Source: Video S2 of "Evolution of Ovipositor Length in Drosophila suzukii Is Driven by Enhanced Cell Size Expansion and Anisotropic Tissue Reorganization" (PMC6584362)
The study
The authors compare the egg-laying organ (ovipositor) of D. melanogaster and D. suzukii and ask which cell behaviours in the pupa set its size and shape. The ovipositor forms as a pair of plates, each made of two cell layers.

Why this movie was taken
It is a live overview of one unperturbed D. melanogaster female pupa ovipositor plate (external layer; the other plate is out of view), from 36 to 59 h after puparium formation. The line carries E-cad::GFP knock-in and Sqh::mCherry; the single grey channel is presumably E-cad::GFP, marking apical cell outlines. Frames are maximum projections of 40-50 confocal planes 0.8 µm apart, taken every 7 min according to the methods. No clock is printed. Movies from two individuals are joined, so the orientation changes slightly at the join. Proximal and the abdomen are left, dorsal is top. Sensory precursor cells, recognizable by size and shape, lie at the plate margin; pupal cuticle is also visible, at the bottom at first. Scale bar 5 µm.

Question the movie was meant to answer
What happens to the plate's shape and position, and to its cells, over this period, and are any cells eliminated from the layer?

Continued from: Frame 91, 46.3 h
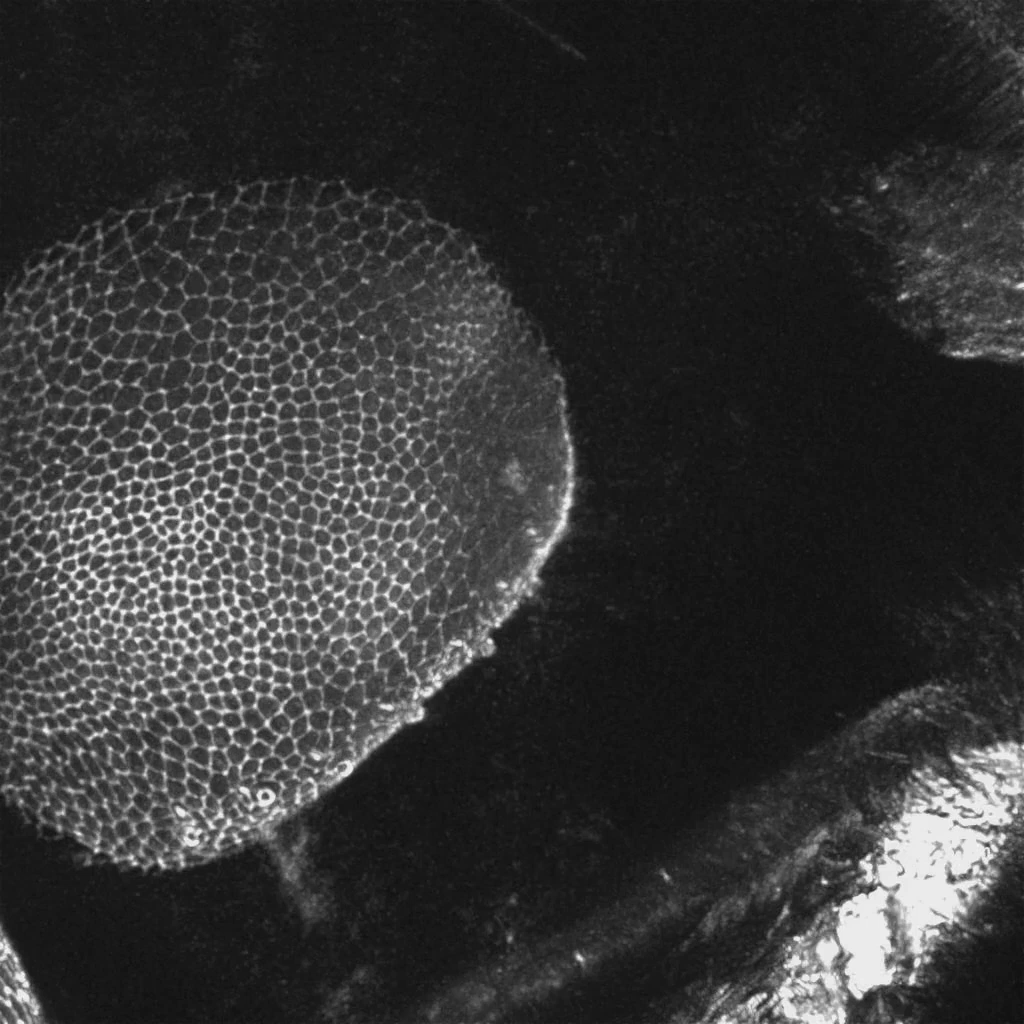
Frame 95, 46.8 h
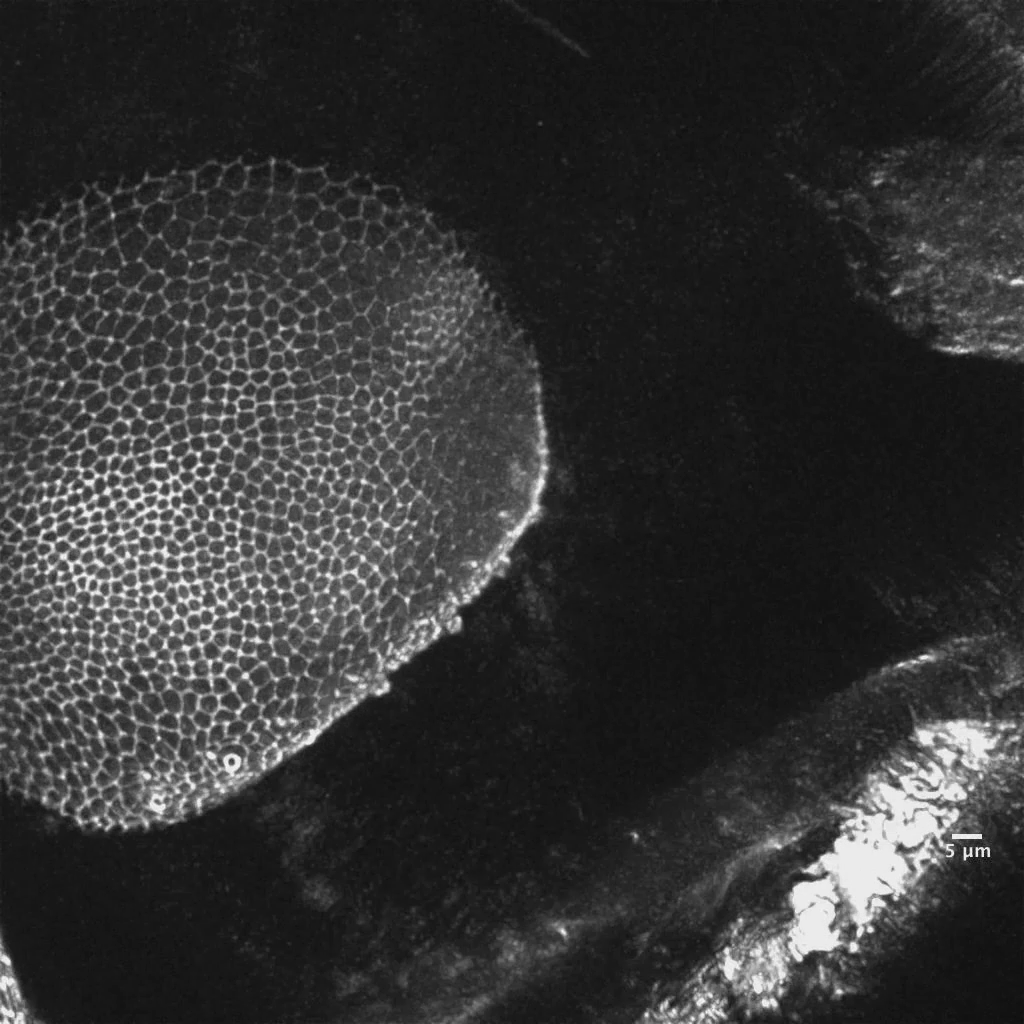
The plate keeps sliding proximally and dorsally at a steady pace while its cells go on shrinking apically. Mid-plate apices lose about another 5% of their area in 0.5 h (to about 7.8 µm²) with no change in shape. The ventral sensory organs move about 8 µm with spacing unchanged, while the tip retreats about 4 µm. The dorsal margin again advances less than the ventral one, about 4 against 7 µm. A ring-shaped organ that lay on the ventral margin turns nearly edge-on there, so rolling adds to contraction in narrowing the outline.

The ventral cuticle shifts about 6-8 µm the same way, but the dorsal-distal cuticle hardly moves and the visible abdomen recedes only slightly. A shared push or link is still plausible, its source unseen.

The ventral smear, now separated from the epithelium, fades in place, and fainter haze appears where the ventral-distal margin has just withdrawn. Both suggest extracellular material left behind, probably cuticle or matrix, rather than expelled cells. The E-cad mesh stays sealed, with no convincing elimination or division; faint distal junctions limit that judgement there.

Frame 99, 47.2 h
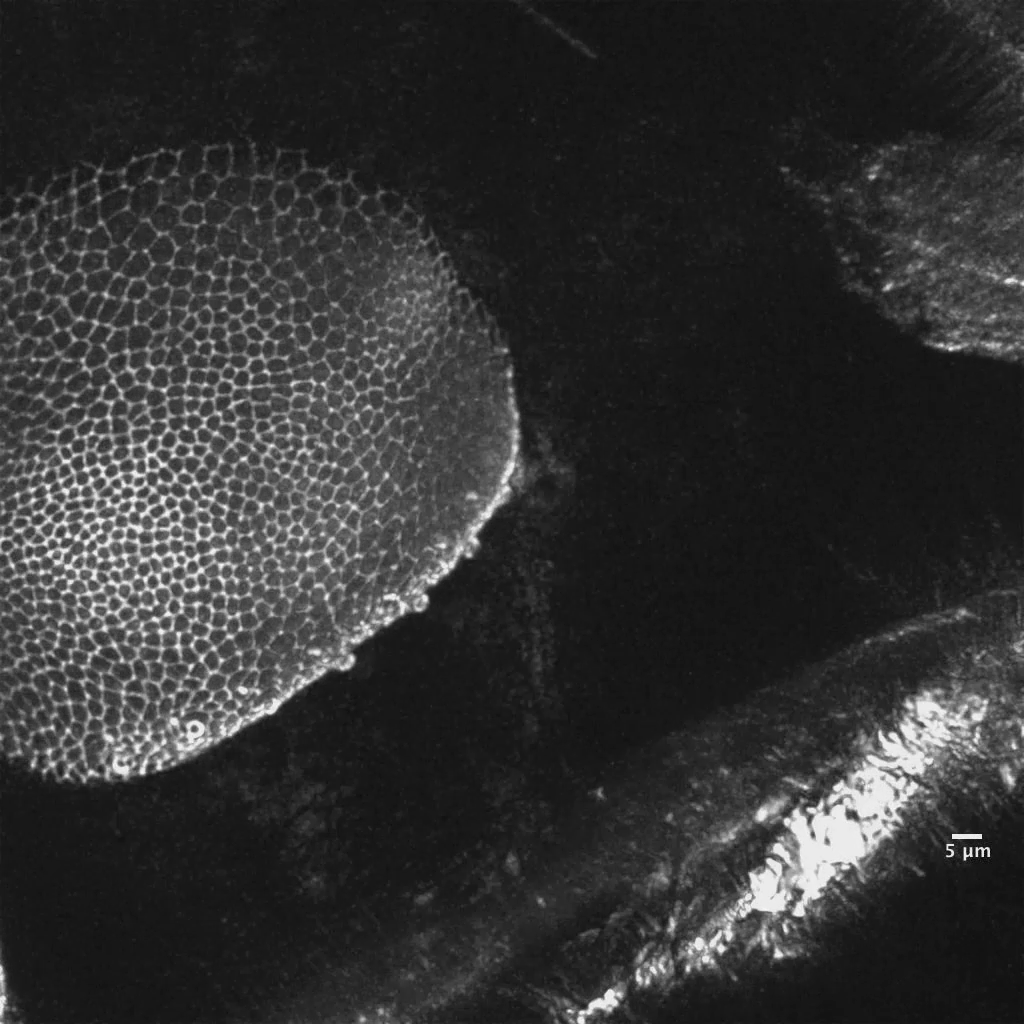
The plate keeps sliding proximally and dorsally at a steady rate while its external sheet contracts and probably also turns about its long axis. The ventral margin and its two ring-shaped sensory organs advance about 8-9 µm in half an hour, the tip about 5 µm, but the dorsal margin only about 2 µm, so the visible outline narrows by roughly 6 µm. Mid-plate apices lose another 6% of their area (7.8 to 7.5 µm²) and draw closer mainly across one axis, by about 3%. That matches part of the narrowing; the organs sitting nearly on the edge suggest that rolling supplies the rest.

The ventral cuticle again keeps pace, about 9 µm, whereas the dorsal-distal cuticle barely moves. This still points to a shared push or link, its source hidden.

Rounded bumps now stand out along the ventral-distal margin. They travel with it and keep roughly regular spacing, so they are probably sensory organs in profile, not cells being expelled. More fixed haze is uncovered beyond the tip, consistent with extracellular material. The E-cad mesh stays sealed, with no convincing elimination or division.

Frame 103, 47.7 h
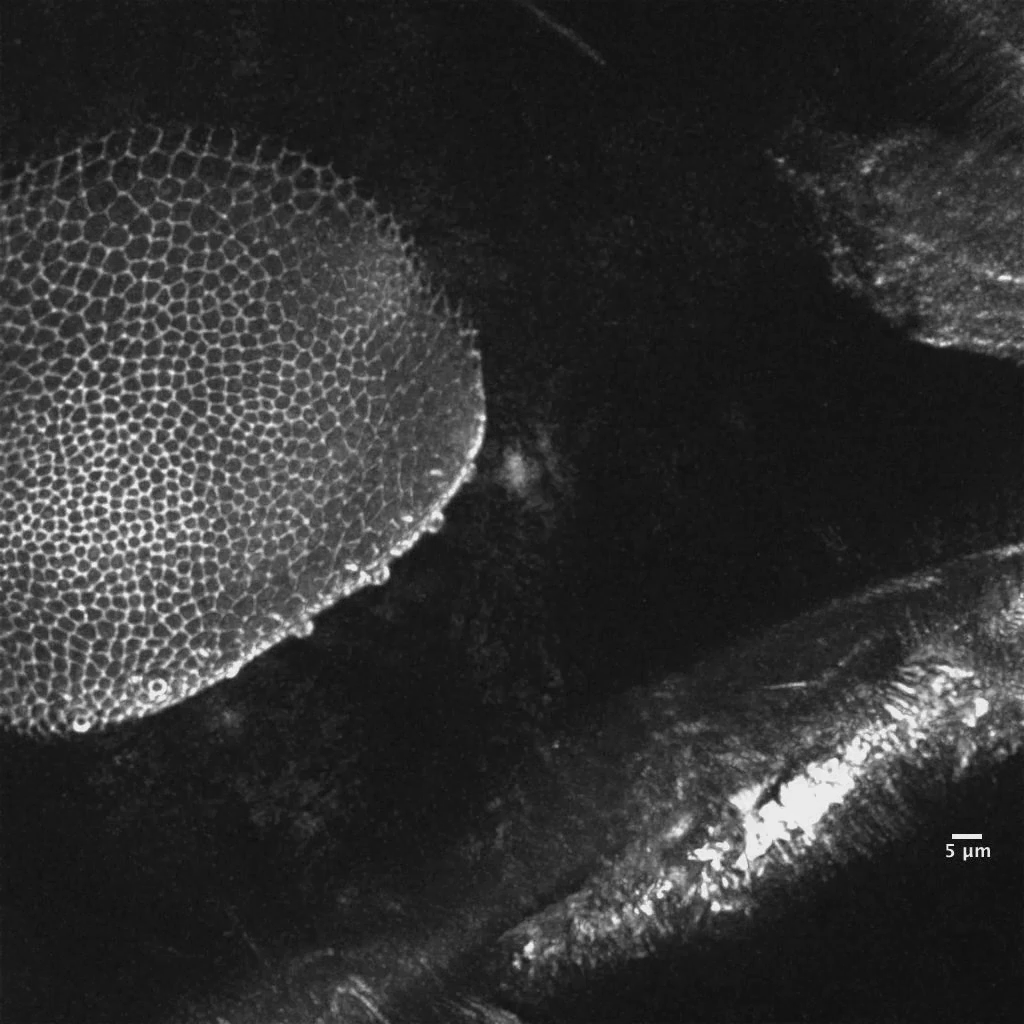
The plate keeps sliding proximally and dorsally while its apices continue to shrink. Mid-plate cells lose about another 5% of their area in 0.5 h (to about 7.2 µm²), still without elongating. The two ventral ring-shaped sensory organs travel about 9-10 µm and the tip about 6 µm. The dorsal margin advances about 4 µm against 8 µm ventrally, so the visible outline narrows again. Broad apices with junctions projecting in profile line the dorsal edge, showing strong curvature there; the contraction is therefore uneven, stronger in the middle and ventral sheet than dorsally, and rolling probably adds to it.

The ventral cuticle shifts about 8 µm distally and up to 13 µm proximally. It therefore deforms rather than moving as a rigid piece, perhaps dragged or pushed from below. The dorsal-distal cuticle moves little, and the abdomen has left view, so its role can no longer be judged.

The fixed spot beyond the distal margin grows clearer as the plate withdraws. It does not travel with the cells, so it is probably extracellular material, not an extruded cell. Sensory bumps keep their spacing, and the E-cad mesh stays sealed, with no convincing elimination or division.

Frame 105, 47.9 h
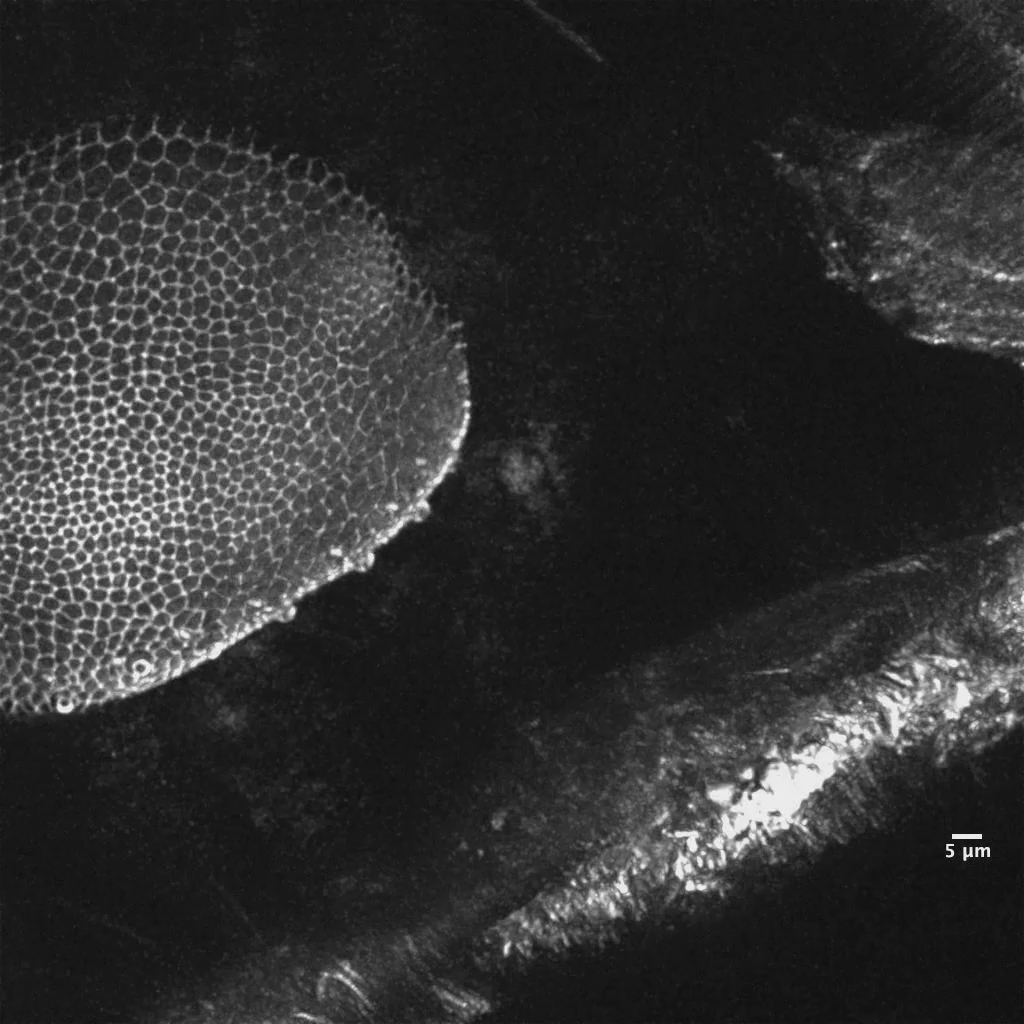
The plate keeps sliding proximally and dorsally, with no change of pace, and its cells still shrink slightly. The two ventral ring-shaped sensory organs each travel about 4 µm in 0.2 h, in two similar steps, and keep their spacing. The bumps along the ventral-distal margin move 3-4 µm and the tip about 2.5 µm. The dorsal outline advances only about 1 µm, so the visible outline narrows a little more. The ring organs come no closer to the edge, so further rolling is not evident here; mid-plate apices lose about 3% of their area, so contraction, together with the tapered plate sliding out of view, probably accounts for the narrowing.

Since 45.0 h the cells that can be followed have lost about 30% of their apical area, to a little over 6 µm², while keeping their shape and nearly all their neighbours. The sheet has therefore condensed by cells narrowing apically, not by rearrangement or loss. The ventral margin has not shortened with it, since its ring organs remain about 14 µm apart.

The ventral cuticle shifts about 3-4 µm with the plate, while the dorsal-distal cuticle stays nearly still. A shared push or link remains plausible. The spot beyond the distal margin now fades and spreads in place, as the ventral smear did, which fits extracellular material rather than an extruded cell. The E-cad mesh stays sealed, with no convincing elimination or division.

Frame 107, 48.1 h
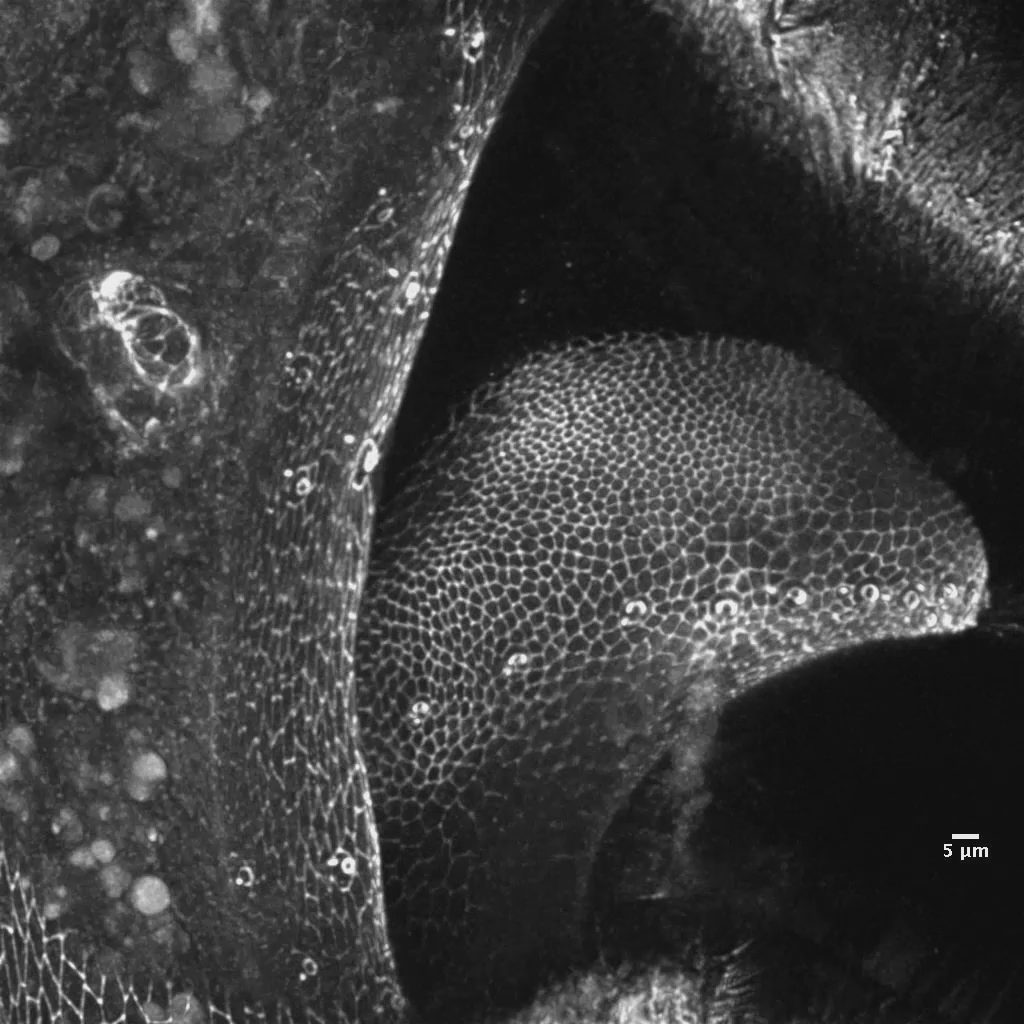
The movie switches to its second individual here, after a blank frame. The plate, abdomen, cuticle and every sensory organ change at once, so nothing across this step counts as movement, and the first plate's slide cannot be followed further.

In this pupa, the plate lies directly against the abdominal epithelium, whose stretched cells run parallel to the shared border and may overlap it. That fits withdrawal toward the abdomen, but does not prove it. The plate is about 115 µm long, with a broad dorsal dome, a concave ventral margin and a narrower distal tip. Viewing angle may add to the difference from the first plate. Its mid-plate apices, about 7-8 µm², are close to the size at which the first plate was last seen.

Sensory organs now form a clear row just inside the ventral margin, closer together distally (about 7-8 µm) than proximally (about 16-24 µm). Adult ovipositor teeth are likewise larger and closer together on the posterior lobe and sparser on the anterior lobe [PMC9116418], so this row probably prefigures them. Cells around the proximal organs have broader apices than those on the dome, while those toward the ventral margin look flattened, probably by curvature. Haze crosses the margin into empty space, as in the first pupa, so it is probably extracellular. The E-cad mesh is sealed where resolved; elimination cannot be judged from one frame.

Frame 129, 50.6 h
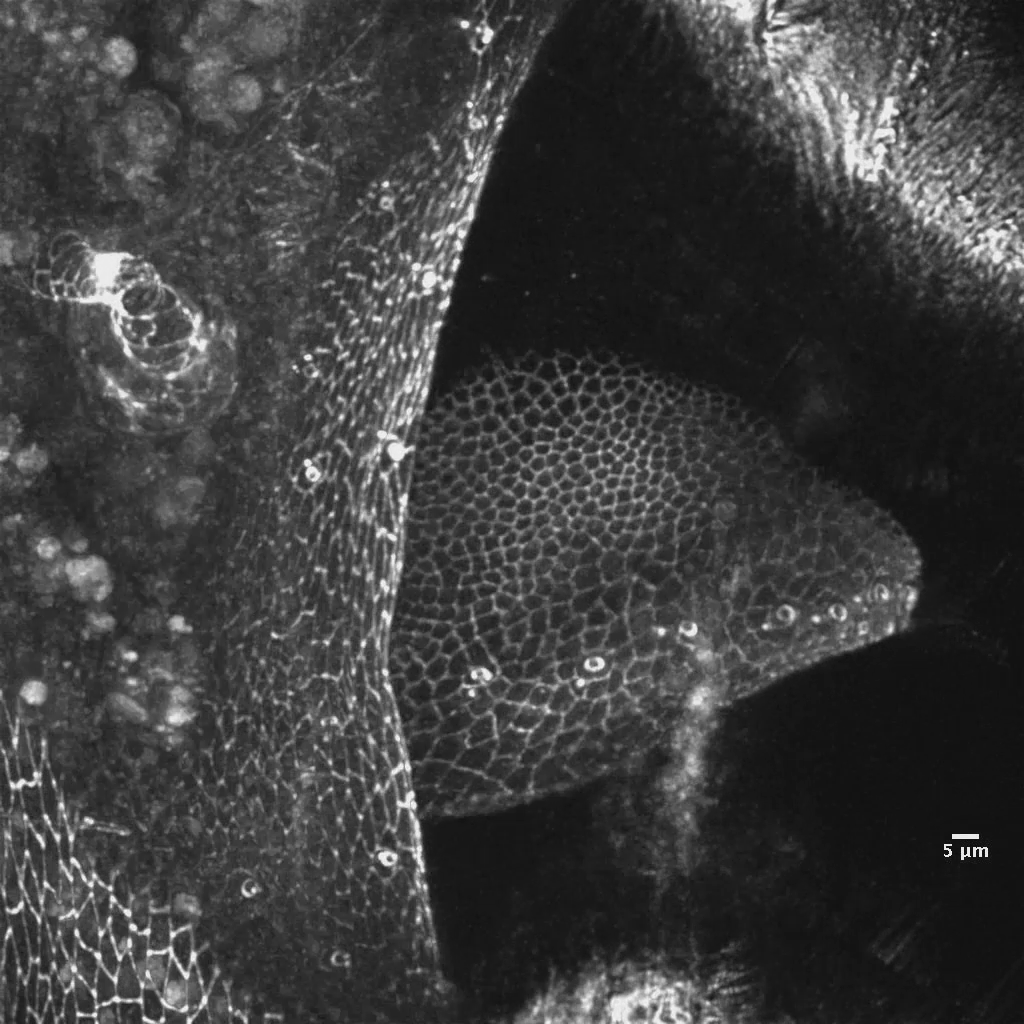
In this second pupa the plate withdraws beneath the abdomen while its epithelium expands apically. The slide starts slowly, then accelerates after about 49 h: a mid-row sensory organ travels about 28 µm, the tip only 12 µm. The two most proximal organs pass intact under the abdominal epithelium, so their disappearance is concealment, not elimination. The abdomen advances about 6 µm distally over the plate, so the two tissues telescope, and overlap is now well supported.

The organs separate: mid-row spacings widen from roughly 13-17 to 18-21 µm. The same cells gain about half or more in apical area (roughly 8 to 11 µm²), slowly at first and mostly after 49.4 h, and their shapes stay as round as before, which tilt alone would not produce. The cells are therefore probably flattening or enlarging apically, lengthening the sheet by about 12% even as its visible outline shortens. In fly wings and legs, a change from tall to flat cells expands the sheet in this way [PMC6035286]. Neighbour exchange cannot be excluded.

The ventral-proximal flap retracts, straightening the concave margin. The haze stays nearly fixed as cells slide past, again suggesting extracellular material. The E-cad mesh stays sealed, with no convincing elimination or division.

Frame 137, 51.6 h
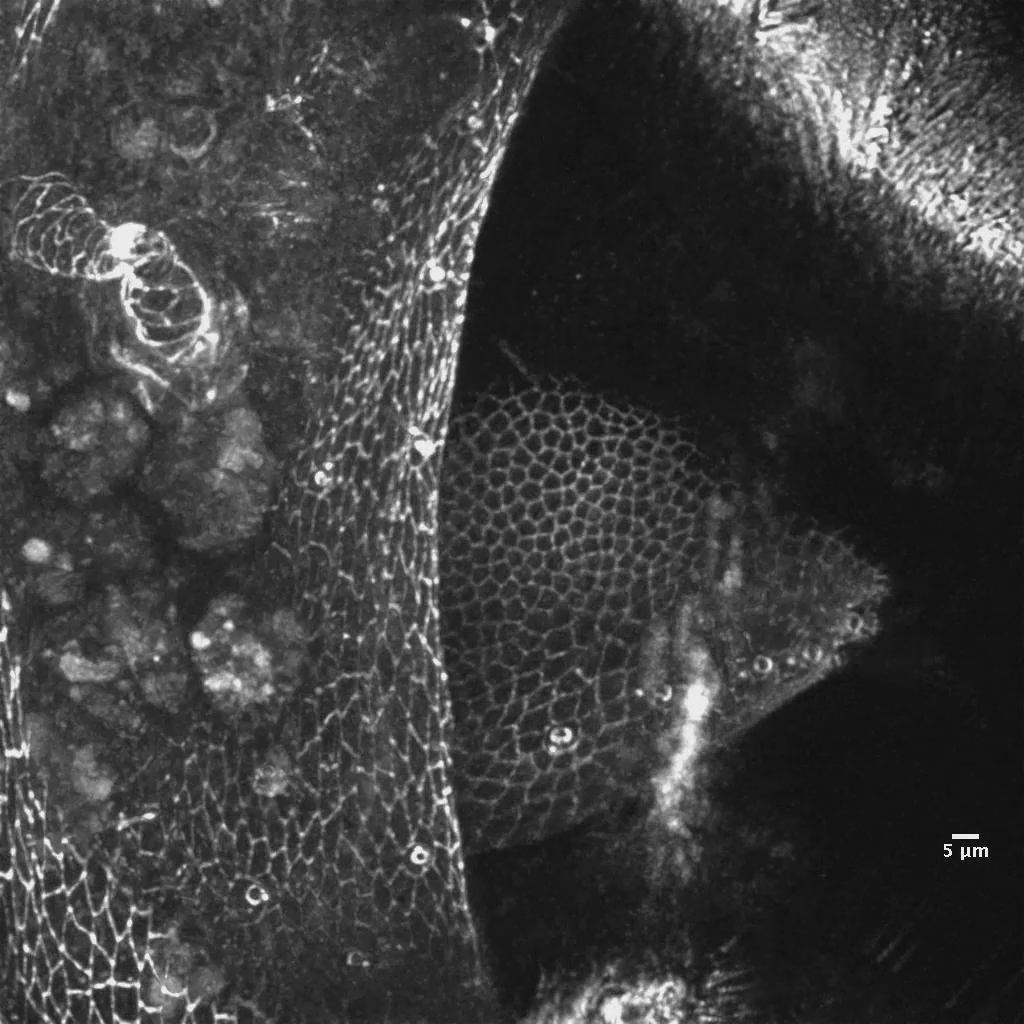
The plate slips further under the abdomen mainly because the abdominal epithelium advances over it, while the plate's own cells keep expanding. The abdominal edge moves distally 8-9 µm, while the plate's tip retreats only about 6 µm, both gradually. Abdominal sensory organs near that edge advance 5-6 µm but those deeper in only 1-3 µm, so this tissue is widening, and fresh cells emerge at its border. It is probably spreading or unfolding, perhaps pushed from inside.

The plate also rolls ventrally. Its mid-row organs move 12-13 µm ventrally, roughly twice as far as either margin, and one more proximal organ passes intact beneath the abdomen. Organ spacing along the row increases little (about 19 to 21 µm proximally), but the followed apices gain another 20-25% in 0.9 h (about 10 to 12 µm²), most of it on the dome and little ventrally. The expansion has therefore moved to the dome more than it has slowed; rolling may bring some dome cells face-on, but their rounded shapes suggest real apical growth as well.

Large granular bodies shift beneath the abdominal epithelium, possibly fat body cells; these are internal cells, not cells extruded from the plate. The brightening haze stays nearly fixed and obscures distal junctions. Elsewhere the E-cad mesh is sealed, with no convincing elimination or division.

